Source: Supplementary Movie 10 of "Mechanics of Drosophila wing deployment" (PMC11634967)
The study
The authors combine imaging, mechanical tests and modelling to study how the folded wings of newly emerged adult Drosophila melanogaster deploy, and how this relates to internal pressure and to the material properties and structure of the wing.

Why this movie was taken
It is an artificial inflation experiment used to test the mechanical model. A wild-type fly (Oregon-R according to the methods) is sacrificed just after emerging from its pupal case. Its scutellum (the thoracic region between the two wings) is pierced with a glass capillary connected to a syringe, and pressure is imposed in plateaus: first 15 kPa, then 17 kPa from t = 23 min. Images are greyscale, with no fluorescent marker mentioned. The file opens with a text card; then the left panel is the top view and the right panel the side view of the fly. The clock is at top left (apparently min:s; 33:50 in the last frame), the imposed pressure at top right. Scale bar 1 mm (side view).

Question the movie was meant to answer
What, if anything, happens to the wings of a dead fly when internal pressure is imposed from outside, and does it depend on the pressure level?

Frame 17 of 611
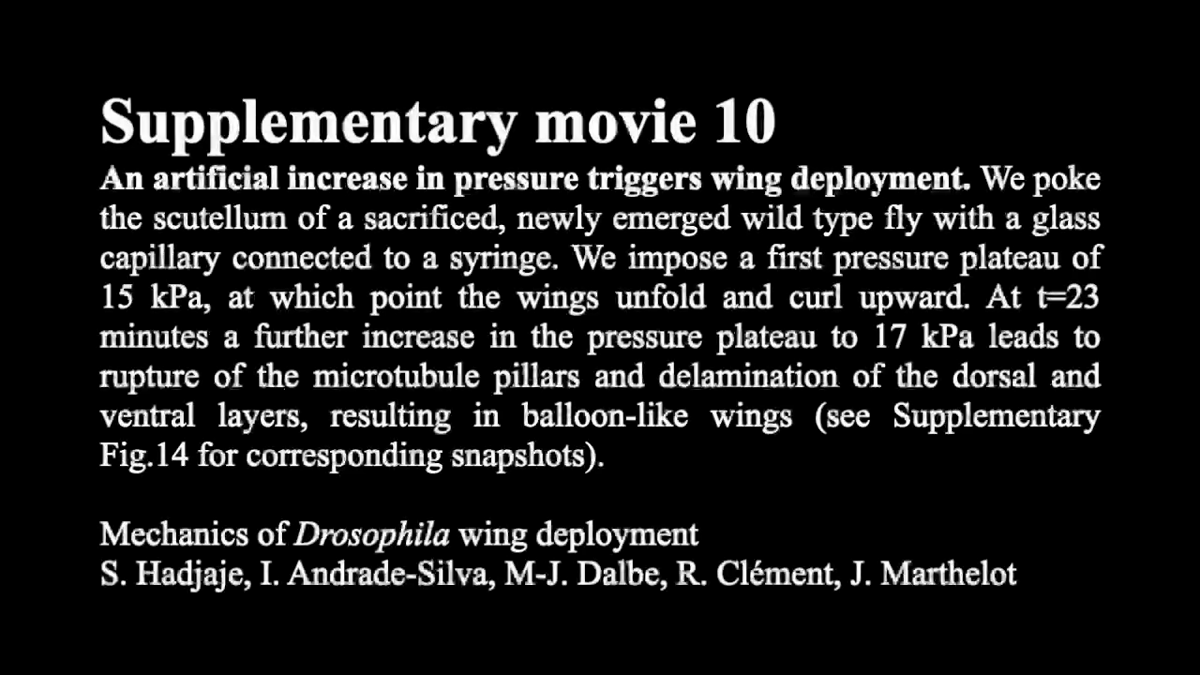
A newly emerged fly carries each wing as a folded, flattened sac: dorsal and ventral epithelial sheets, each covered by soft, still extensible cuticle, held together by cell-to-cell contacts that microtubule bundles brace like pillars, with veins running between them. In a living fly, abdominal muscle contraction and swallowed air raise hemolymph pressure, and fluid pushed in through the hinge opens the folds and stretches the sheets. Hormonal signalling, notably bursicon, then drives cuticle hardening, and the epithelial cells are later cleared so the two cuticles bond into a thin blade.

The experiment replaces the fly's own pump with a syringe feeding the scutellum of a dead animal. If the wings open, pressure alone suffices to drive deployment, without muscle activity or behaviour, although recently dead tissue still keeps its cytoskeleton and adhesions. Stepping from 15 to 17 kPa asks how much load those dorsal-ventral links can bear.

No fly is visible yet, so this frame gives no evidence of the wings' state. The opening card states the authors' conclusions: unfolding with upward curling at 15 kPa, then pillar rupture and ballooning at 17 kPa. The wing shapes can be checked in the coming frames; unlabelled microtubules cannot be seen breaking at this scale.

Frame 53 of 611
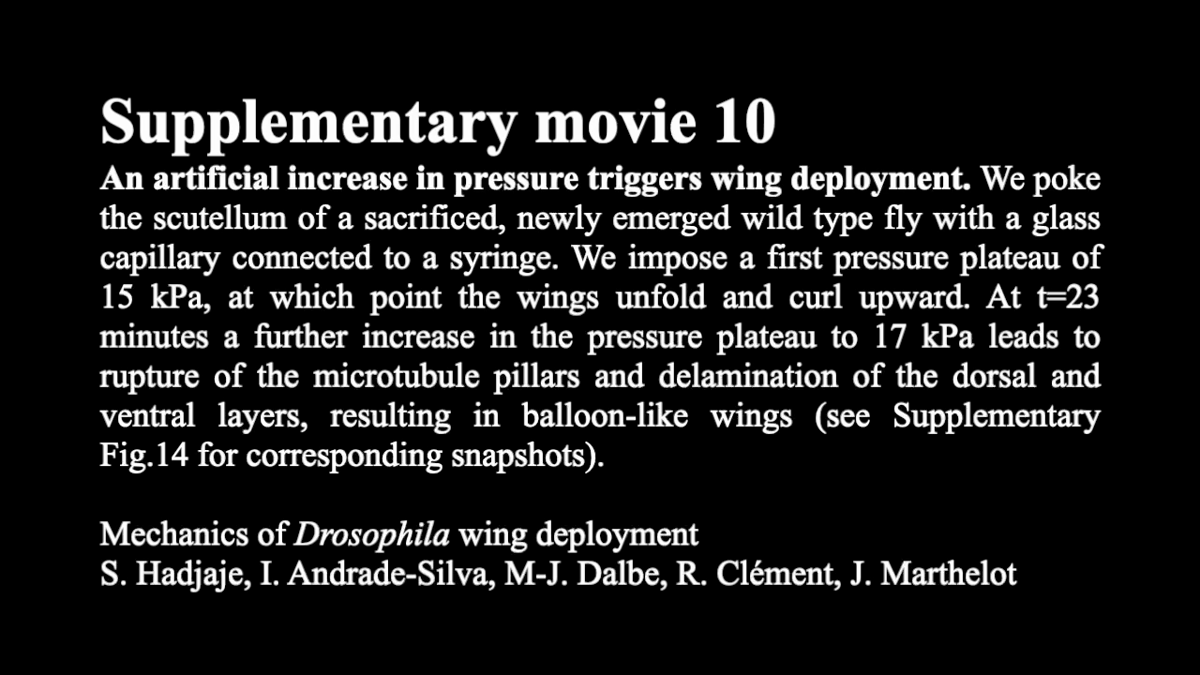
The fly's wings have still not come into view: the opening text card stays up unchanged, so this interval says nothing about how the tissue responds to pressure, and no experimental time has been shown passing.

One point is worth holding ready for when the wings appear. The two outcomes the authors describe would load the wing differently. Unfolding and curling need the dorsal and ventral sheets to stay tied together, so that pressure spreads the wing in its plane; upward curling would probably mean the ventral sheet lengthens more than the dorsal one. Ballooning needs the ties to fail, so that the sheets part and the wing thickens. The side view should therefore be the better test of separation, and the top view of spreading. Because the higher pressure follows a long hold at the lower one, slow weakening of dead tissue could also contribute to any later failure.

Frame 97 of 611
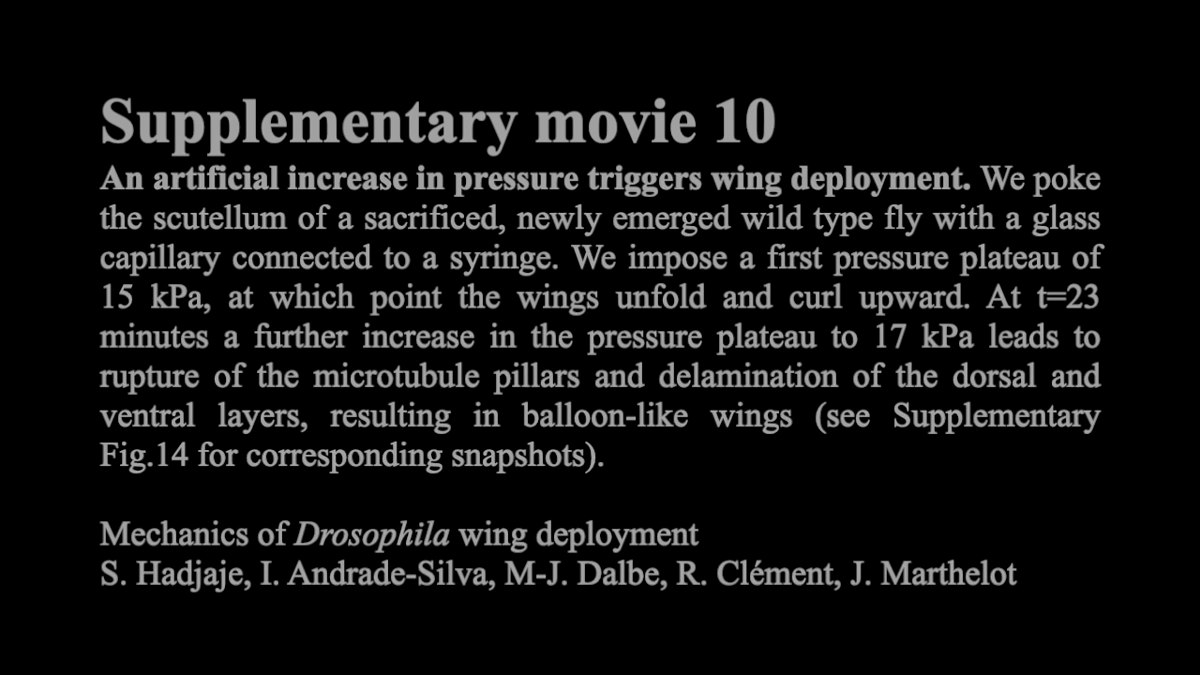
The fly and its wings are still out of view: the opening card is only fading out, so no experimental time or pressure has been shown and nothing can yet be said about the tissue's response.

When the wings appear, the first thing to establish is their starting state, because every later change is judged against it. A wing from a fly killed just after emergence should still be a compact, creased pad, if the animal had not begun its own expansion. That baseline also matters for cause: opening that follows the imposed pressure would point to the syringe, whereas a wing already partly open could owe some of its shape to the fly's own pumping before death. Comparing left and right wings will help too, since both should receive the same thoracic pressure, and a difference between them would probably reflect local resistance at the hinge or folds.

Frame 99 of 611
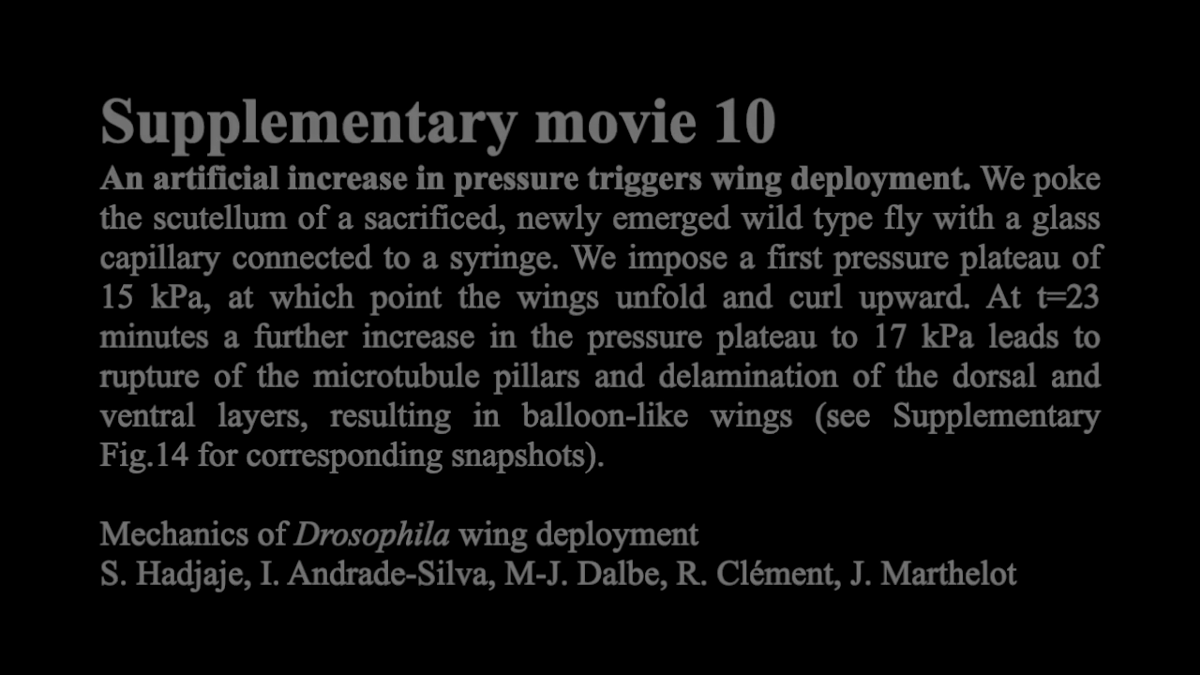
The fly and its wings are still not in view: the opening card has only dimmed further, with no clock or pressure reading, so this interval adds no evidence about how the tissue responds to pressure. The wings' starting state, and whether they open at 15 kPa, remain to be seen.

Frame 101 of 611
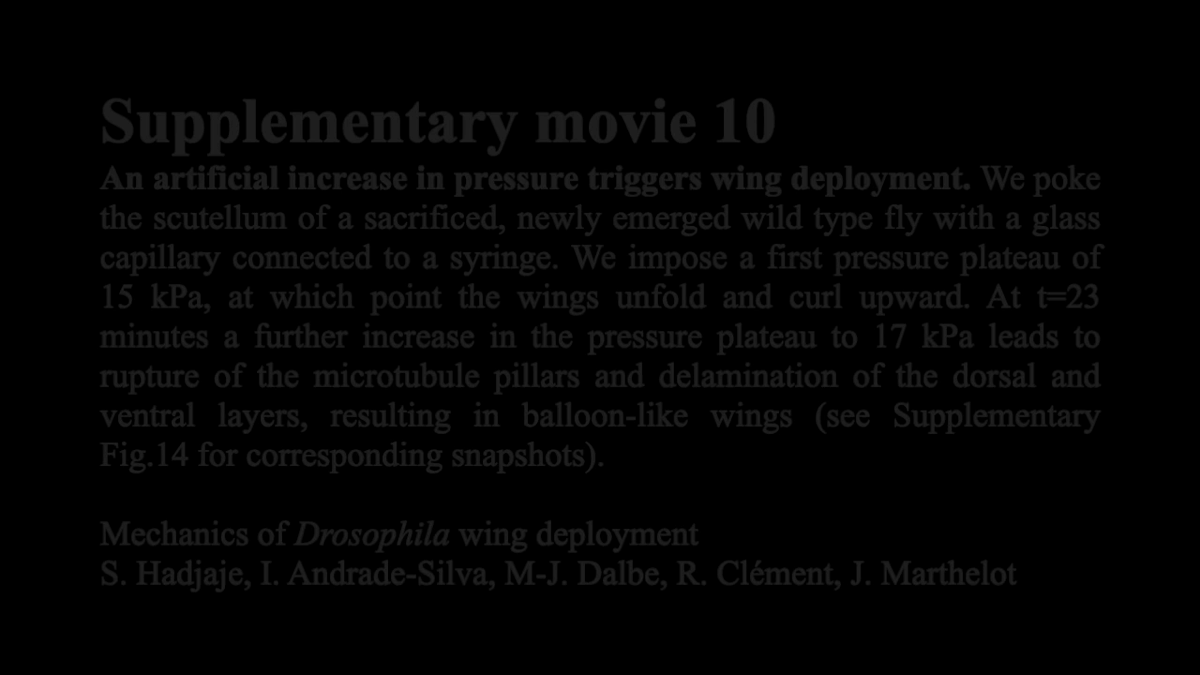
The fly's wings are still out of view: the opening card has faded almost to black, with no clock or pressure reading, so this interval shows nothing of how the tissue responds to pressure. The wings' folded state before loading, and any opening at 15 kPa, still have to be judged from the frames to come.

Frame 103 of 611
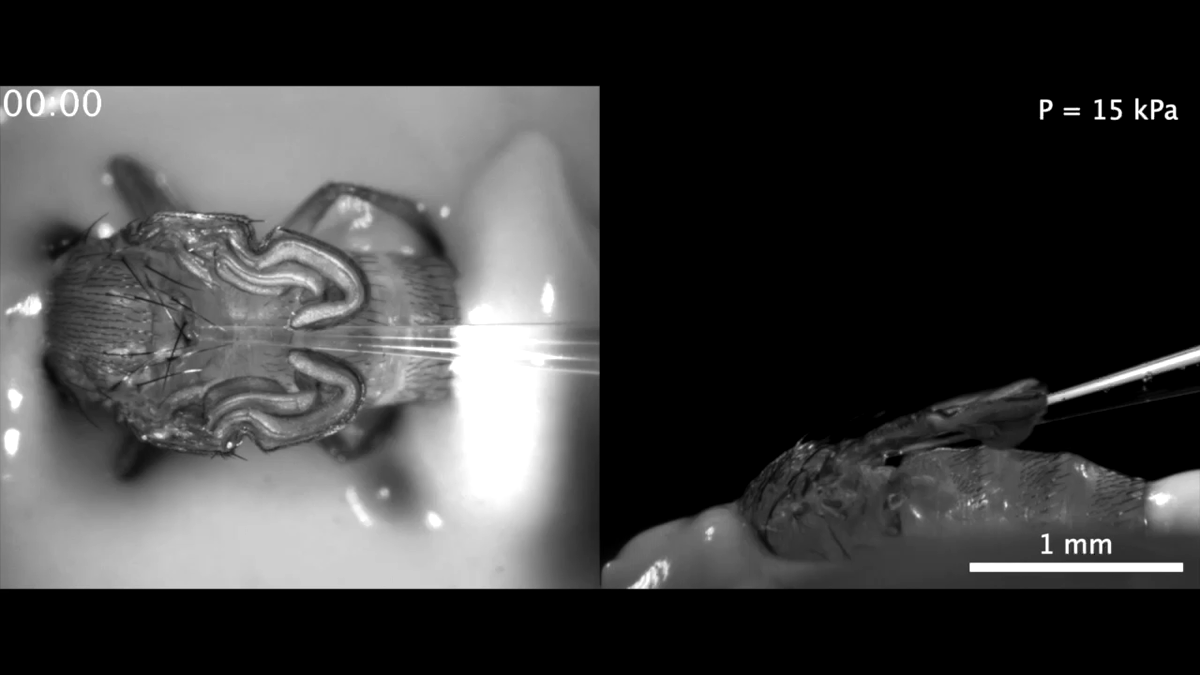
The fly's wings begin the pressure test still packed as creased pads, the undeployed baseline the experiment needs. In the top view, each wing doubles back on itself in serpentine folds, its distal part turned in toward the midline, and much of the abdomen lies uncovered. In the side view, the pad extends less than about 1 mm beyond the thorax, whereas an expanded adult wing is roughly 2 mm or more. The animal had therefore probably done little of its own expansion before it was killed.

The left and right folds nearly mirror each other, as expected if folding is set during development, so both wings enter the test in a similar state. The capillary reaches the scutellum from behind, where it should feed the thoracic hemolymph space that connects with both wings through their hinges. The clock reads 00:00 with 15 kPa imposed, but no response can be judged yet; neither ballooning nor spreading is evident.

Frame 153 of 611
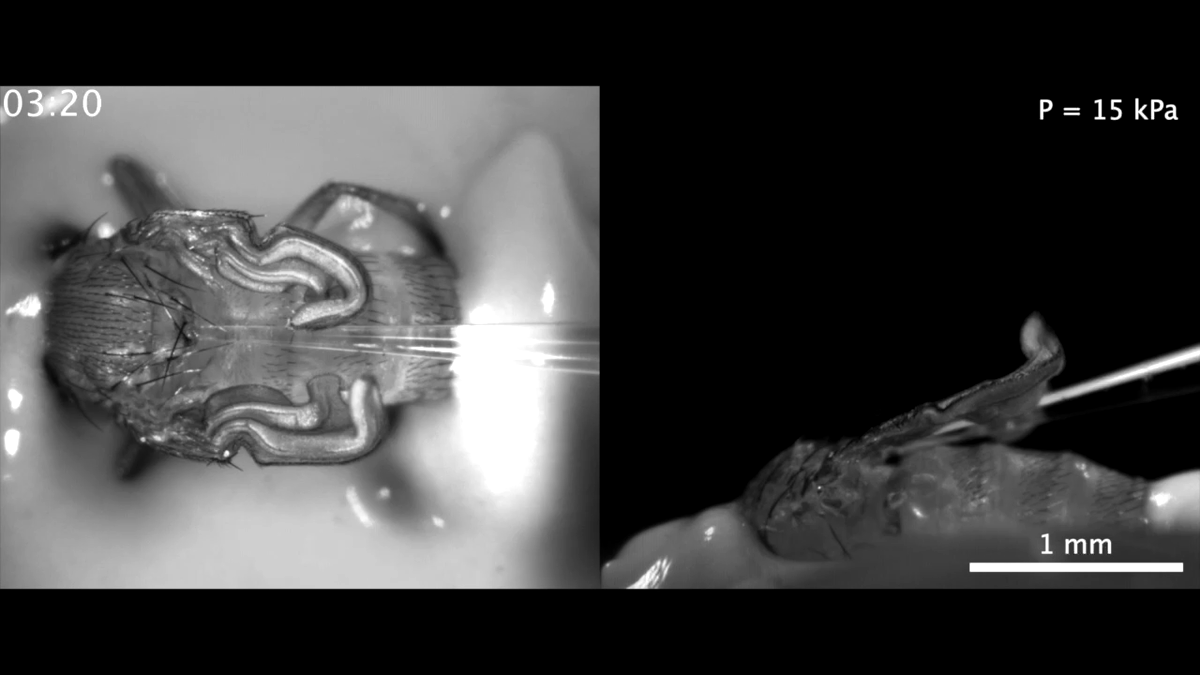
The fly's left wing has begun to unfold under external pressure alone, so neither muscle contraction nor behaviour is needed to start it. At 15 kPa both wings held their folds for about two minutes. The left distal fold eased slightly by 02:20 and then kept opening to 03:20 without slowing: the tip rose by about 0.05 mm every ten seconds, nearly 0.3 mm in all. The tip also swung away from the midline, while membrane once tucked between the folds spread into view.

Just before this, the thorax stopped sinking and lifted by several micrometres, between about 01:50 and 02:20, with no change in the pressure readout. Better fluid delivery to the body therefore probably triggered the opening, although slow creep of soft cuticle until one crease gave way could have contributed. The rising tip could reflect fold rotation as much as unequal stretching of the two sheets. The blade shows no ballooning, so its dorsal-ventral links are apparently holding.

The right wing stays folded. If pressure reaches both hinges equally, its folds or inlet probably resist more; restricted flow on that side is also possible.

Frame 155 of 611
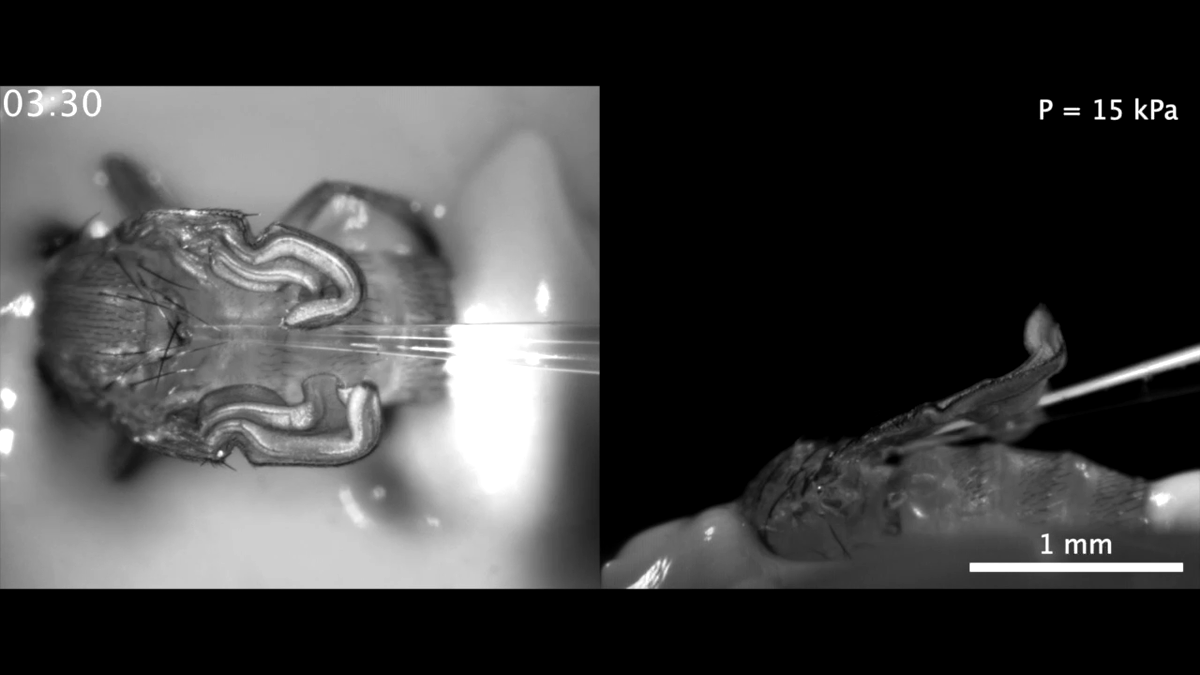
The left wing keeps opening at 15 kPa with only a slight loss of pace: over these ten seconds the raised tip gains about 0.04 mm in height, against about 0.05 mm per ten seconds just before. The release has therefore not run out, and the gentle slowing fits an opening crease whose remaining movement is set by fluid entering the narrow space between the sheets, or by viscous yielding of the soft cuticle and epithelium. The movie cannot yet separate these. A sliver of membrane beside the distal fold is slightly clearer, but the top view was refocused onto the raised wings, so this may not be real unfolding, and the blurred thorax and abdomen are no sign of body change.

The right wing keeps its tight serpentine folds, so the asymmetry persists. Neither wing shows ballooning, so there is still no sign of the sheets separating.

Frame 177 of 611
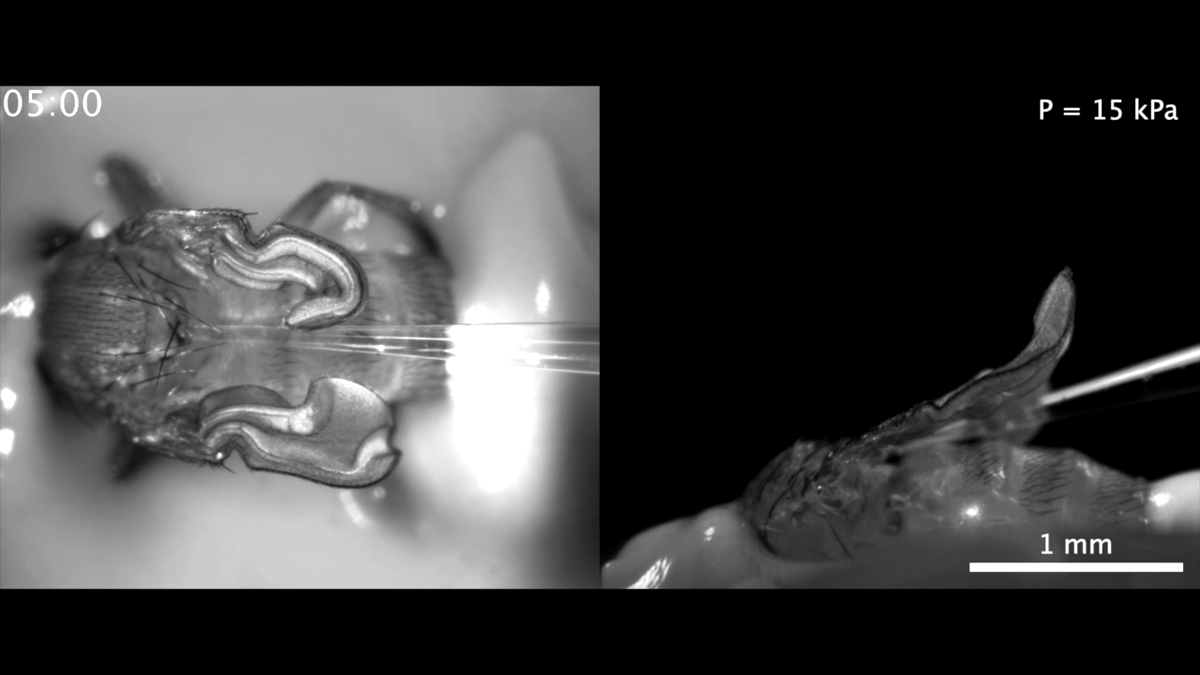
The left wing's distal fold keeps unrolling at 15 kPa, with the lift of its tip slowing smoothly from about 0.03 to just over 0.01 mm per ten seconds. The opening travels across the blade: the inner part flattens first, between about 03:40 and 04:20, into a smooth convex sheet. The crease retreats toward the outer margin, which is probably the leading edge, and by 05:00 only a short, notched remnant is left near the tip. Stiffer veins or cuticle there could hold the fold longest, and the falling pace fits a crease that grows harder to open as it shortens, or fluid that arrives more slowly.

The tip rises by about 0.2 mm as the distal blade opens and curves upward. Much of the new area is probably released from the fold, though stretching of the sheets may add to it. The blade stays thin from the side, so the dorsal-ventral links still appear to hold.

The left wing's proximal folds barely change and the right wing stays folded, so the response remains local, probably set by each fold's resistance or by fluid access.

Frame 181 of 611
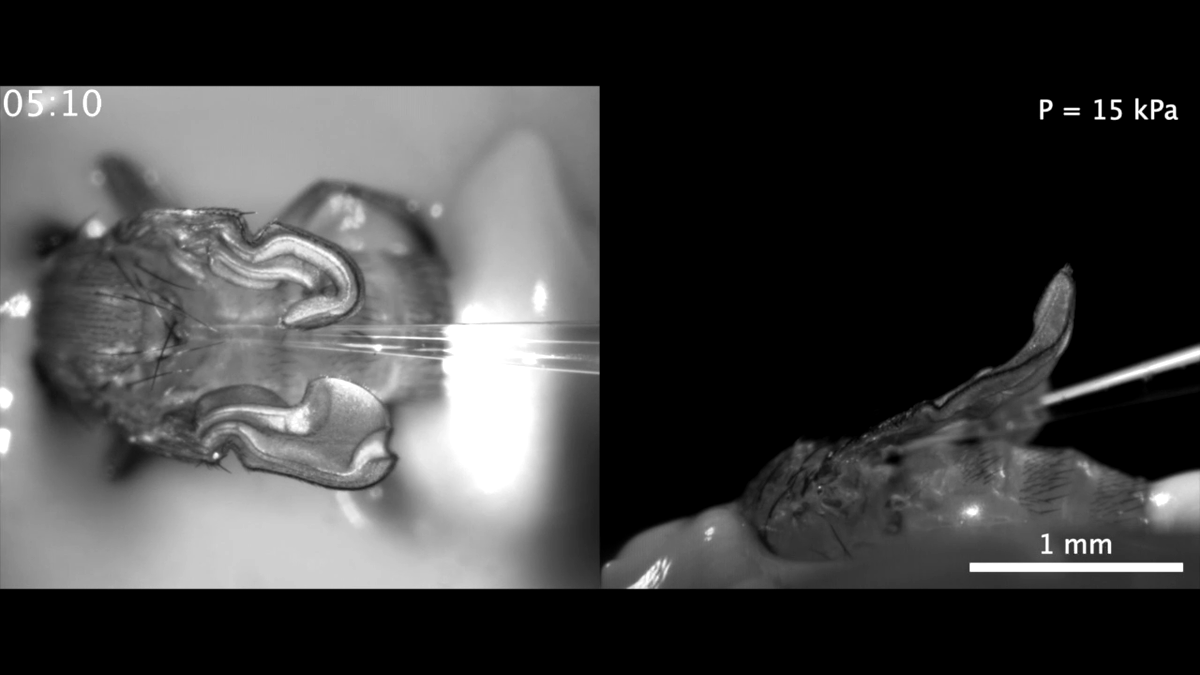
The left wing keeps creeping open at 15 kPa, with most of the change confined to its last distal crease. Over these ten seconds the notched remnant near the tip gapes slightly, its outer corner shifting a little away from the midline, while the already flattened inner blade holds its smooth, convex form. The tip gains only about 0.015 mm in the side view, the same pace as just before. The top view was refocused here, so the slight shift of the fly's outline with the capillary is not tissue movement.

That pattern suggests the remaining resistance now sits mainly at this crease in the distal blade. Slow yielding of its soft cuticle and epithelium could set the pace, as could fluid entering the pinched space between the sheets; the movie does not distinguish them.

The left wing's proximal folds and the whole right wing remain packed, and the open blade stays thin, so there is still no sign that the dorsal and ventral sheets are parting.

